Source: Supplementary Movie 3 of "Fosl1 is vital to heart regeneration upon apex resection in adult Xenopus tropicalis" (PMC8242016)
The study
The authors cut off the tip (apex, about 14%) of the ventricle in 6-month-old male Western clawed frogs, follow the heart over the next weeks, and test what the transcription factor Fosl1 does after heart injury in frogs and mice.

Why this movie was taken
It is one of four films of whole beating hearts: one from a sham-operated frog and three from resected frogs at 7, 14 and 30 days post-resection (dpr). By its number this one is the 14 dpr heart; nothing in the frames labels the day. The frog was anaesthetised on ice, and the heart was taken out, cleaned of blood clot, kept in culture medium and filmed with a Leica M205FA stereo microscope. No fluorescent marker or transgene is described for these films; the colours appear to be those of the tissue. Single panel, no clock; the legend says beating was captured within 20 seconds, but the frame interval is not given. Scale bar 1 mm.

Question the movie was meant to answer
Does the isolated heart beat at 14 dpr, how often, and how does the ventricle, including the operated apex, look and move?

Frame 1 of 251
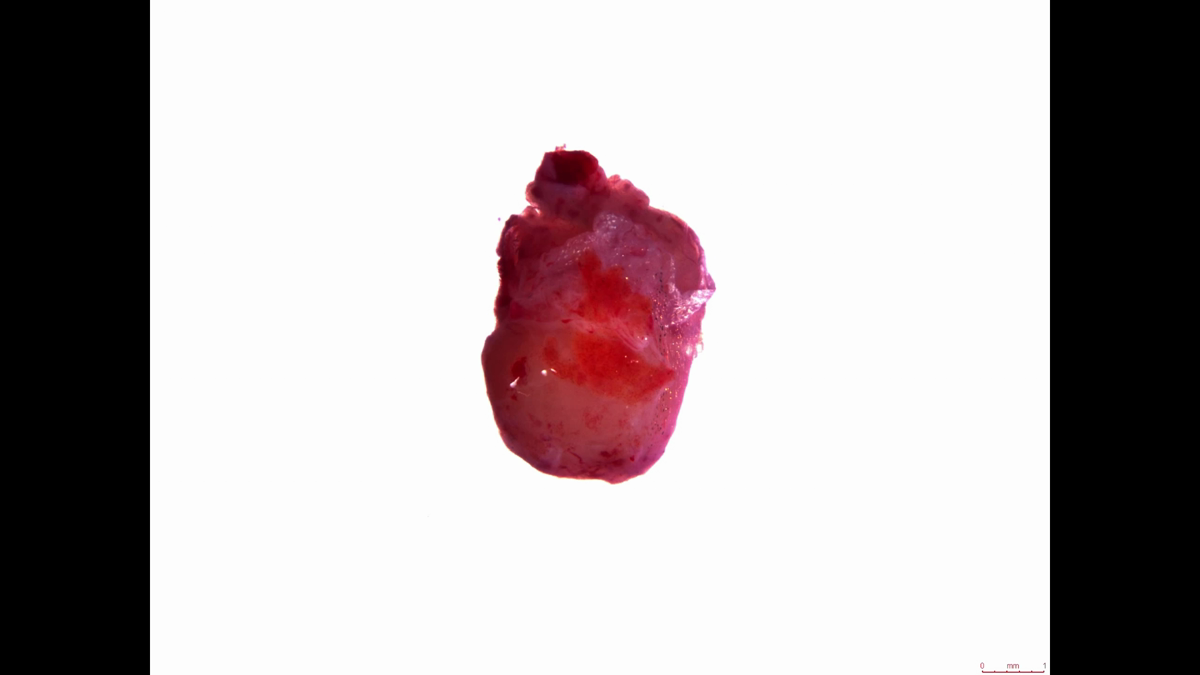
This is an isolated adult frog heart, which can beat without nerves because its pacemaker lies in its own muscle. In frogs, the sinus venosus on the dorsal side normally fires first. The wave then crosses the two atria, pauses at the atrioventricular junction and sweeps the single ventricle, which ejects through the outflow tract. The ventricle wall is mostly a sponge of muscle strands bathed in blood. The film asks whether this sequence still runs, and how the ventricle and its operated tip move, about two weeks after apex resection if the movie number gives the day correctly.

A groove separates the rounded ventricle from the darker base, where the atria and great vessels probably lie; the blood-dark stump at the top is probably a cut vessel, perhaps the outflow tract. The ventricle ends in a blunt, closed surface with small red spots and streaks, which could be healing-tissue vessels or trapped blood. No open wound or large clot shows, but clot was removed, and the surface cannot distinguish new muscle from scar. Shiny membrane over the base may be pericardium or adhesions. The red patches across the groove are probably residual blood. The wall is pale elsewhere, which could mean little blood inside, but one frame cannot give the beat phase.

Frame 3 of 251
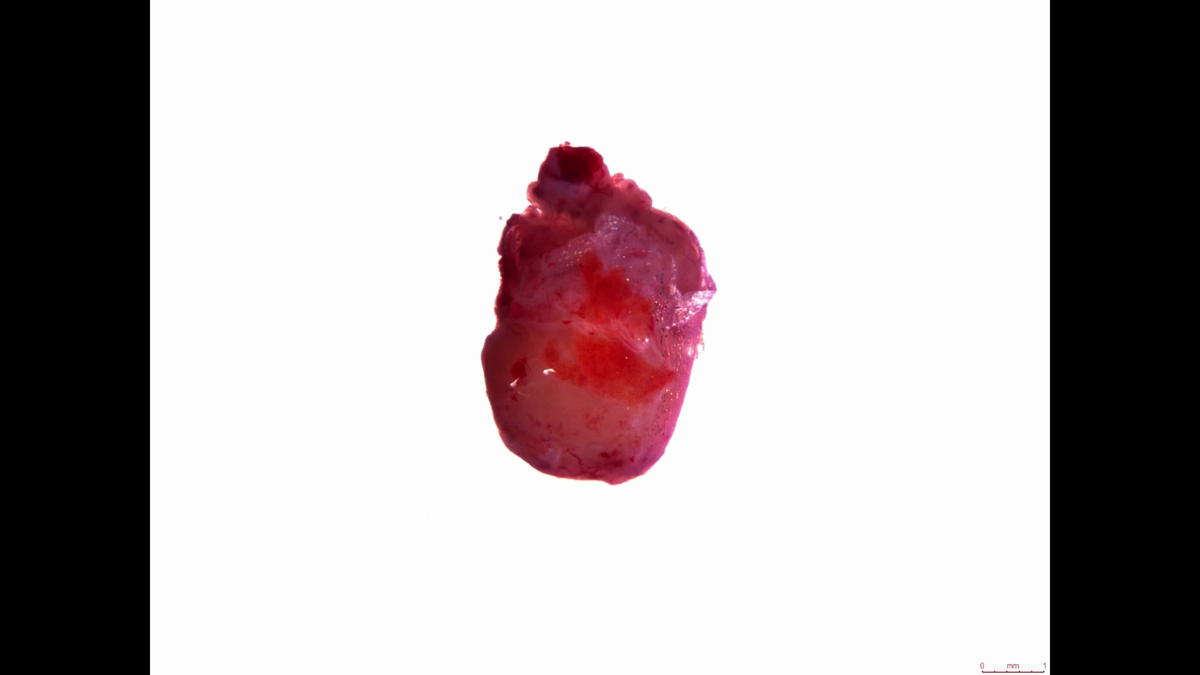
The base of the heart is moving, and the ventricle is just beginning to widen. The cut vessel stump shifts by just under 0.1 mm, away from the ventricle and slightly sideways. The lobed tissue below it follows less, and the atrial margins barely move, so the whole heart has not simply drifted. The ventricle broadens by about 0.025 mm, under 1% of its width, and the marks at its operated tip shift about 0.015 mm away from the base.

The gradient at the base suggests that muscle or elastic wall near the stump is changing length. It could be an early pull from the sinus, or the outflow tract recoiling after the previous beat; two frames cannot separate these. A ventricle that widens while the atria keep their width would fit relaxation and early filling after a beat that ended before filming, but so small a change could also be tilt. Its contraction, and that of the tip, has not yet been tested.

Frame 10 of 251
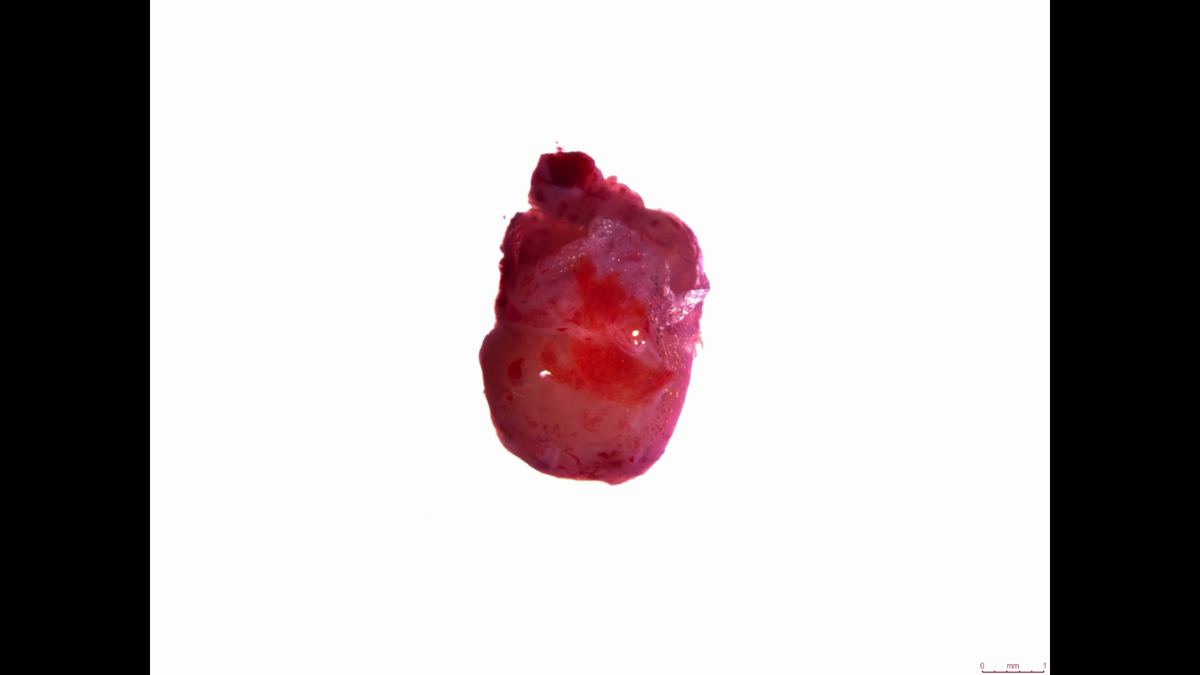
The atria contract now, after the ventricle has widened. Up to frame 8 the base stays close to its outward position while the ventricle broadens by about 0.05 mm, shared between both sides, as a relaxing wall taking in blood would. The base then shortens and narrows mainly between frames 8 and 10. The vessel stump moves about 0.06 mm toward the ventricle and 0.1 mm sideways, the lobed tissue beside it tucks in against the atrial border, and both atrial margins draw inward, narrowing the atria by about 0.07 mm. Convergence from several sides fits active muscle shortening better than drift.

The middle of the groove is pushed about 0.07 mm toward the apex, yet the ventricle keeps its new width and the operated tip hardly moves, so the ventricle has not contracted. This matches the usual frog sequence, in which slow atrioventricular conduction lets the atria empty first. The reversal of the stump's earlier outward movement makes that movement look more like relaxation or recoil of the base after a previous beat. How the tip responds to ventricular activation is still to be seen.

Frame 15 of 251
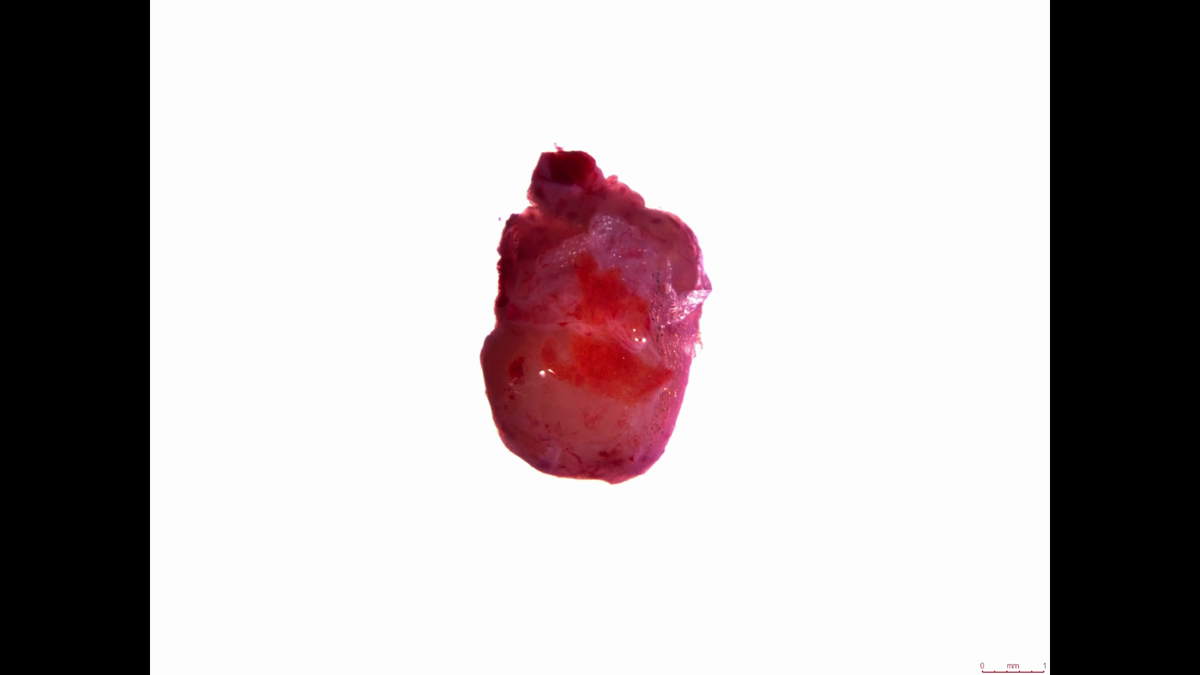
The atria finish contracting and begin to relax, and the ventricle starts to contract. By frame 13 the atria have narrowed a little further, by about 0.025 mm, and the groove has been pushed slightly further toward the apex. By frame 15 both atrial margins have moved back outward, widening the atria by about 0.06 mm, and the middle of the groove, with the membrane and residual blood over the atria, has returned by 0.1 mm or slightly less toward the base. In the same step the ventricle narrows by about 0.045 mm from both sides, and its operated tip shifts roughly 0.02 mm toward the base.

Sides and tip converging together fit an active squeeze of the ventricle. Release of the atrial push may add to it, but that push did not widen the ventricle, so its release alone should not narrow it. The narrowing begins about five frames after the atria began to contract, as expected from the slow-conducting atrioventricular muscle of adult ectotherms, including Xenopus laevis (PMC3439475). The tip clearly takes part in the movement, but it could be shortening itself or be drawn along by muscle above it.

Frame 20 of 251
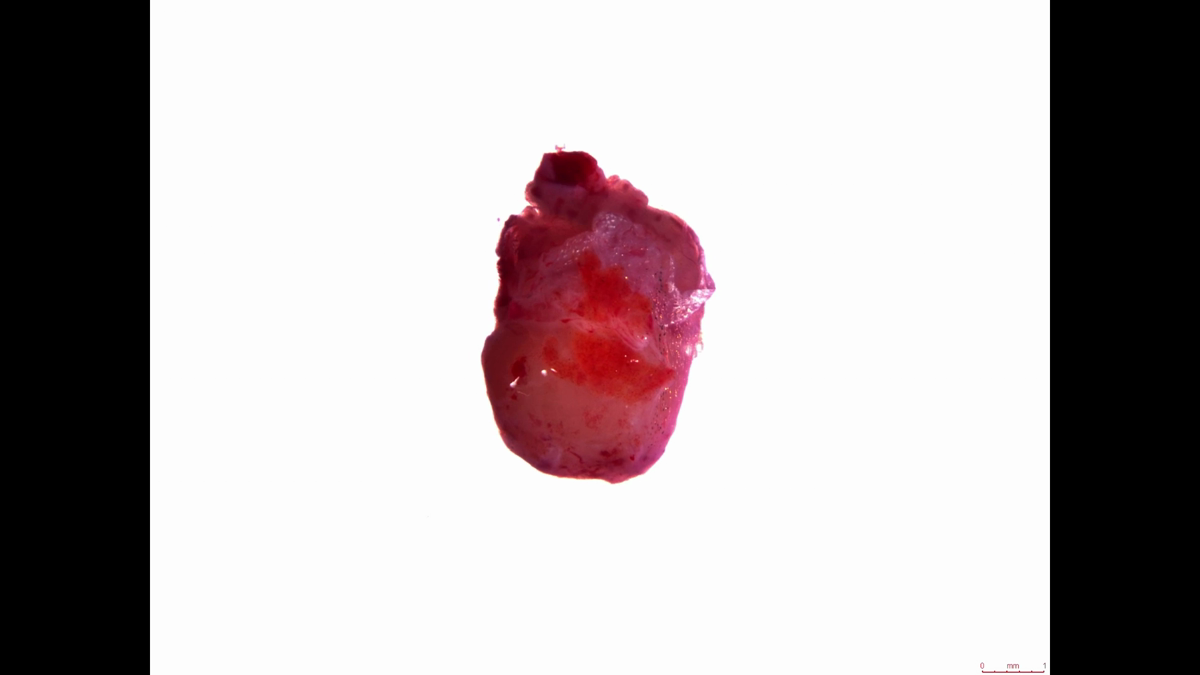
The ventricle completes its contraction while the base refills. By frame 18 the ventricle has narrowed by a further 0.02 mm, making about 0.07 mm or 2% of its width since frame 13, and it then holds that width. Its operated tip has shifted another 0.01 mm toward the base. This is the first complete ventricular contraction of the film: small, but coming from both sides and the tip together.

The lobed tissue below the cut stump bulges outward on both sides, widening by roughly 0.1 mm in total, and the atria spread by about 0.045 mm. Most of this happens by frame 18 and then slows. The end of the stump hardly moves, so the opposite-sided spread is real expansion rather than drift. If the lobed tissue belongs to the outflow tract, blood ejected by the ventricle could be widening it, although elastic recoil or fluid from the veins could do the same. The membrane and residual blood over the atria slide sideways and toward the base, as they would if carried on a stretching wall.

The tip moves with the beat, but whether its own muscle shortens is unresolved.

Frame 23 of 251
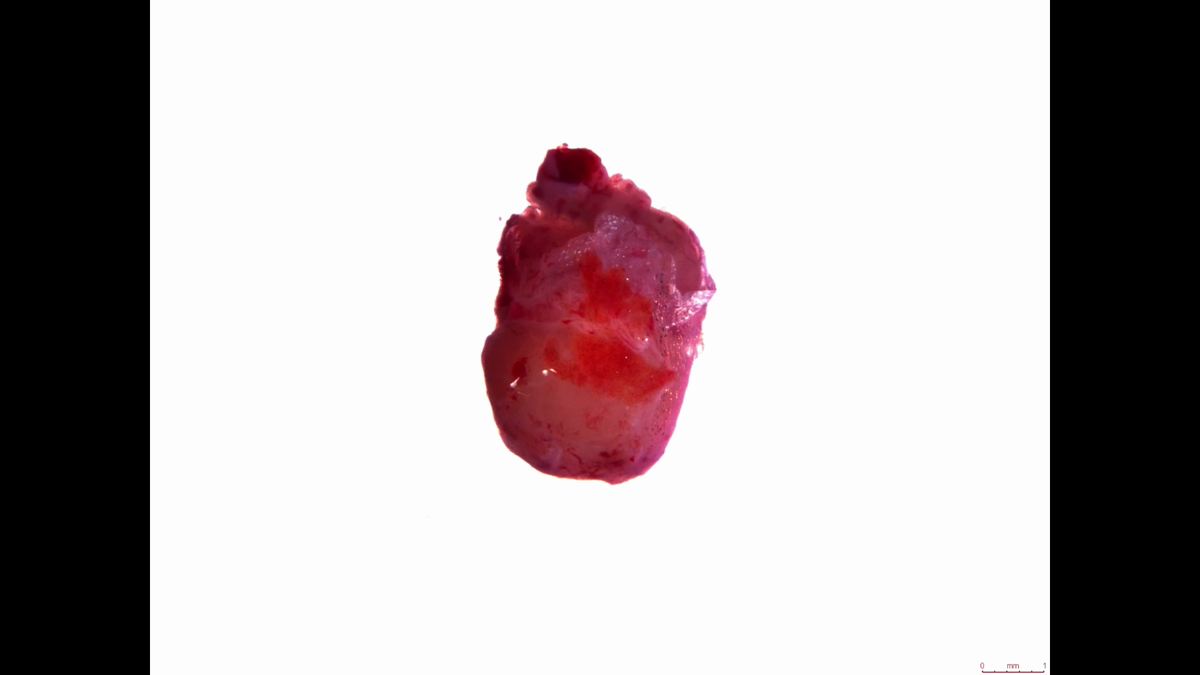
The base of the heart lengthens again as the ventricle comes to the end of its contraction. The stump moves roughly 0.04 mm away from the ventricle and 0.05 mm sideways. The lobed tissue below it follows less, while the atrial margins and the membrane over them barely move, so the whole heart is not drifting. The ventricle widens by about 0.015 mm and its operated tip shifts by a similar distance away from the base, a first hint that its muscle is relaxing.

The stump's movement coincides with this early relaxation, so it could be recoil of an outflow tract that the ventricle had loaded. Early activity of the hidden sinus, or fluid entering the base, could also lengthen it.

This resembles the outward shift in frames 1–3, with atrial and then ventricular contraction in between, which hints at a beat of about 20 frames. One repeat cannot establish a rhythm, and without a known frame interval it gives no rate. So far each atrial contraction seen has been followed by one of the ventricle, as in normal conduction.

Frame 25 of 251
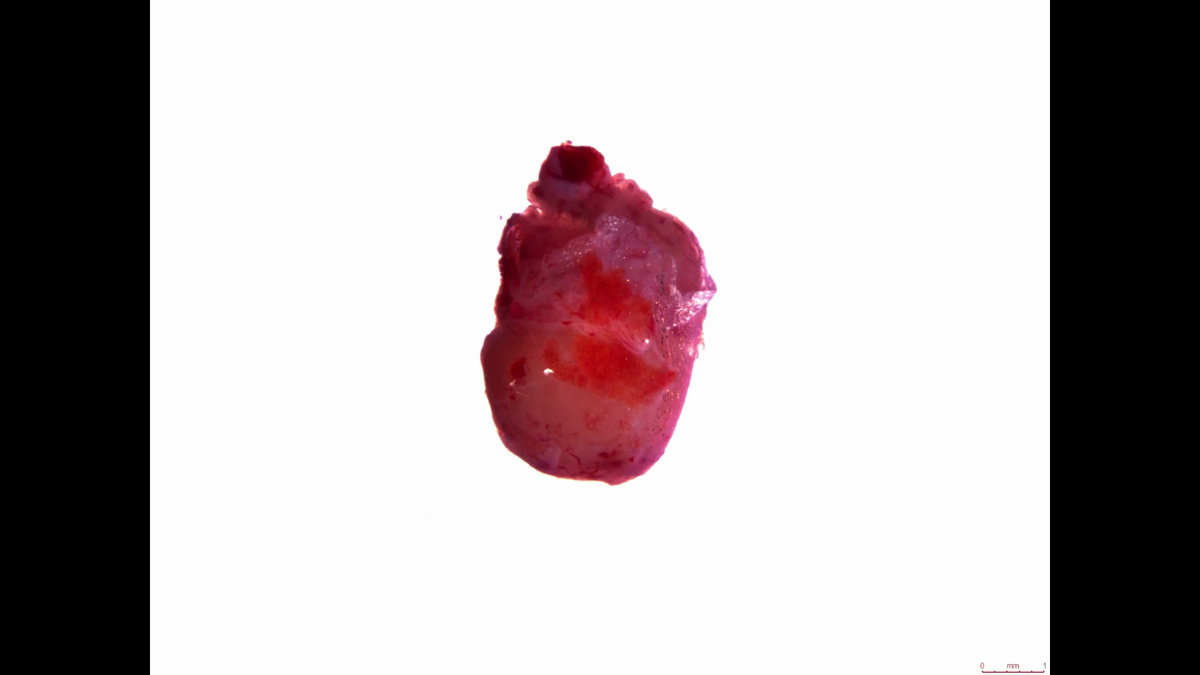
The ventricle is now relaxing and widening while the base keeps lengthening. The ventricle broadens by about 0.04 mm in this short step, with both sides moving outward, and its operated tip edges slightly further from the base. The shoulder on the side away from the shiny membrane carries its blood spot outward by 0.01–0.02 mm, and the wet surface there reflects light differently, so its curvature has probably changed. The atria keep their width, so this is not blood pushed in by an atrial squeeze; relaxing muscle that springs open and draws in blood fits better.

The vessel stump moves about 0.03 mm further from the ventricle and 0.04 mm sideways, continuing its path since frame 20. The lobed tissue follows only partly and the atrial margins stay nearly fixed. Its movement again runs alongside ventricular relaxation, which suits recoil of the outflow tract, although sinus activity remains possible.

Early wall tensing before ejection could also reshape the shoulder, but it would not be expected to widen the whole ventricle.

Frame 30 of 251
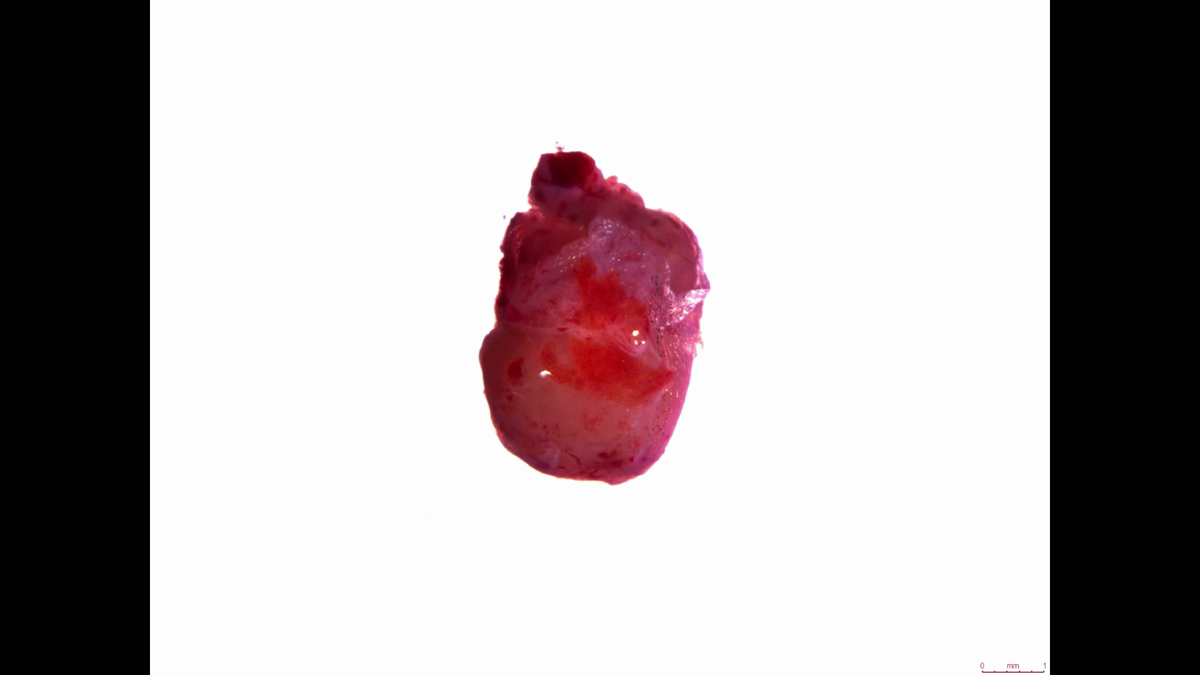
The atria contract again, into a ventricle that has just finished widening. Until frame 28 the ventricle still broadens, by about 0.02 mm, while the stump only starts to turn back. By frame 30 the cut stump has moved about 0.07 mm toward the ventricle and 0.1 mm sideways, the lobed tissue has tucked in, and both atrial margins have drawn inward, narrowing the atria by about 0.07 mm. Such fast convergence fits active shortening better than drift, although sinus or vessel muscle may contribute.

The same sequence ran at frames 8–10, so the heart probably beats about every 20 frames, driven by its own pacemaker. The ventricle again widened before the atria squeezed, which makes its filling mainly a matter of its own relaxation.

The middle of the groove shifts about 0.07 mm toward the apex, while the ventricle keeps its width and the operated tip hardly moves. The contracting base is therefore probably pushing the groove, and the ventricle has not yet been activated in this beat.

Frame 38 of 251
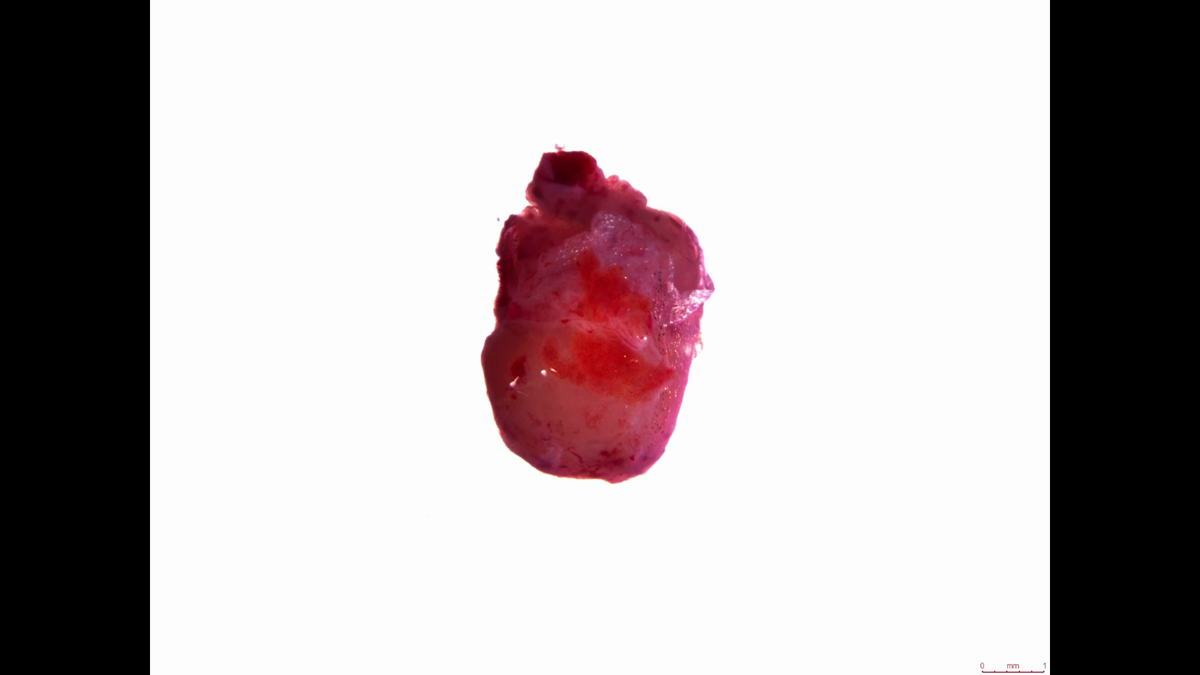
The atria complete their squeeze and refill, and the ventricle contracts in their wake. By frame 33 the atria have narrowed by a further 0.03 mm and pushed the groove slightly further toward the apex. Then, between frames 33 and 38, they widen by about 0.085 mm, while the lobed tissue below the stump broadens on both sides. Over the same frames the ventricle narrows by about 0.07 mm, or 2%, from both sides, and its operated tip shifts about 0.03 mm toward the base.

The same order followed the earlier atrial contraction (frames 13–20), so one ventricular beat follows each atrial beat. The broadening lobed tissue may be receiving ejected blood.

The middle of the groove moves about 0.14 mm back toward the base, so the visible upper ventricle lengthens even as it narrows. The release of the atrial push and the refilling atria probably draw the groove back. They do not readily explain why both sides and the tip of the ventricle close in, which points to a circumferential squeeze of its muscle. The tip moves as part of this beat, but its own shortening cannot be separated from a pull by the muscle above.

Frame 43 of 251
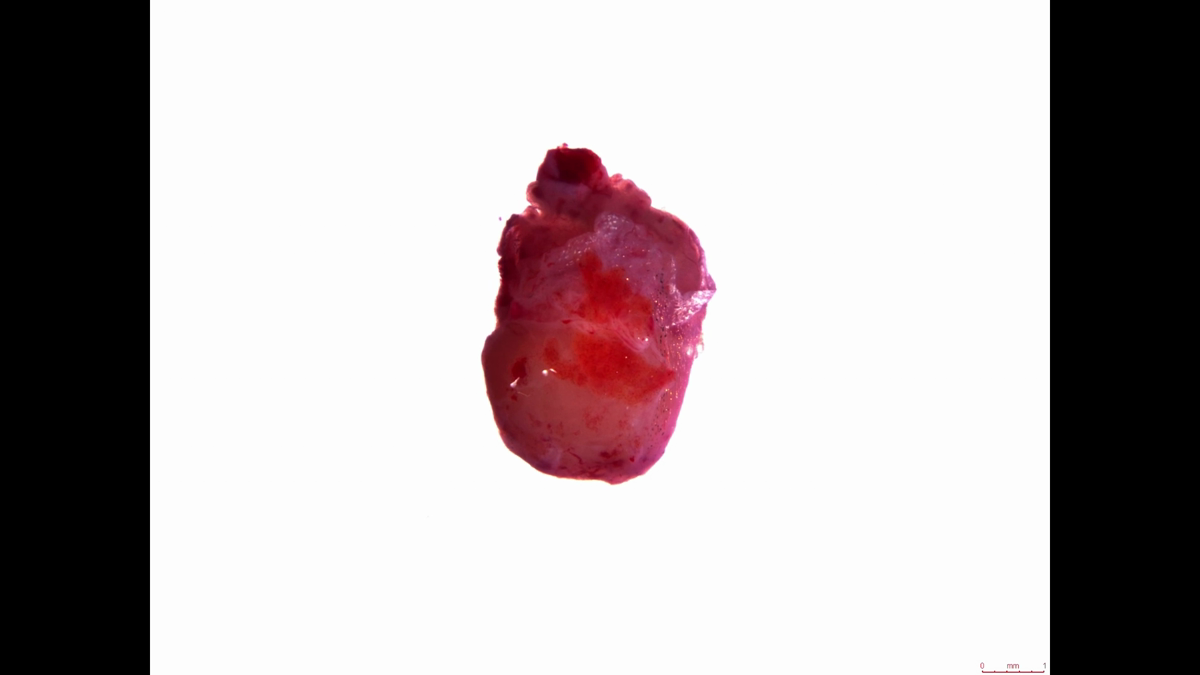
The base of the heart lengthens again just as the contracted ventricle begins to relax. Little changes until frame 40. By frame 43 the vessel stump has moved about 0.04 mm away from the ventricle and 0.05 mm sideways, with the lobed tissue following less. Both atrial margins shift slightly the same way, so the base mainly tilts and stretches rather than swells. The ventricle widens by about 0.015 mm, and its operated tip shifts nearly 0.02 mm away from the base.

This is the third such outward movement, after frames 3 and 23, which supports a steady pacemaker driving the heart about every 20 frames. If the whole film spans the 20 seconds mentioned in the legend, that is roughly 38 beats per minute, but the frame interval is not confirmed.

Each outward movement has come as the ventricle starts to relax. Outflow-tract recoil after ejection would give that timing, as would a sinus that fires early and fills the base. Over two complete cycles, the ventricle has contracted once after each atrial contraction.

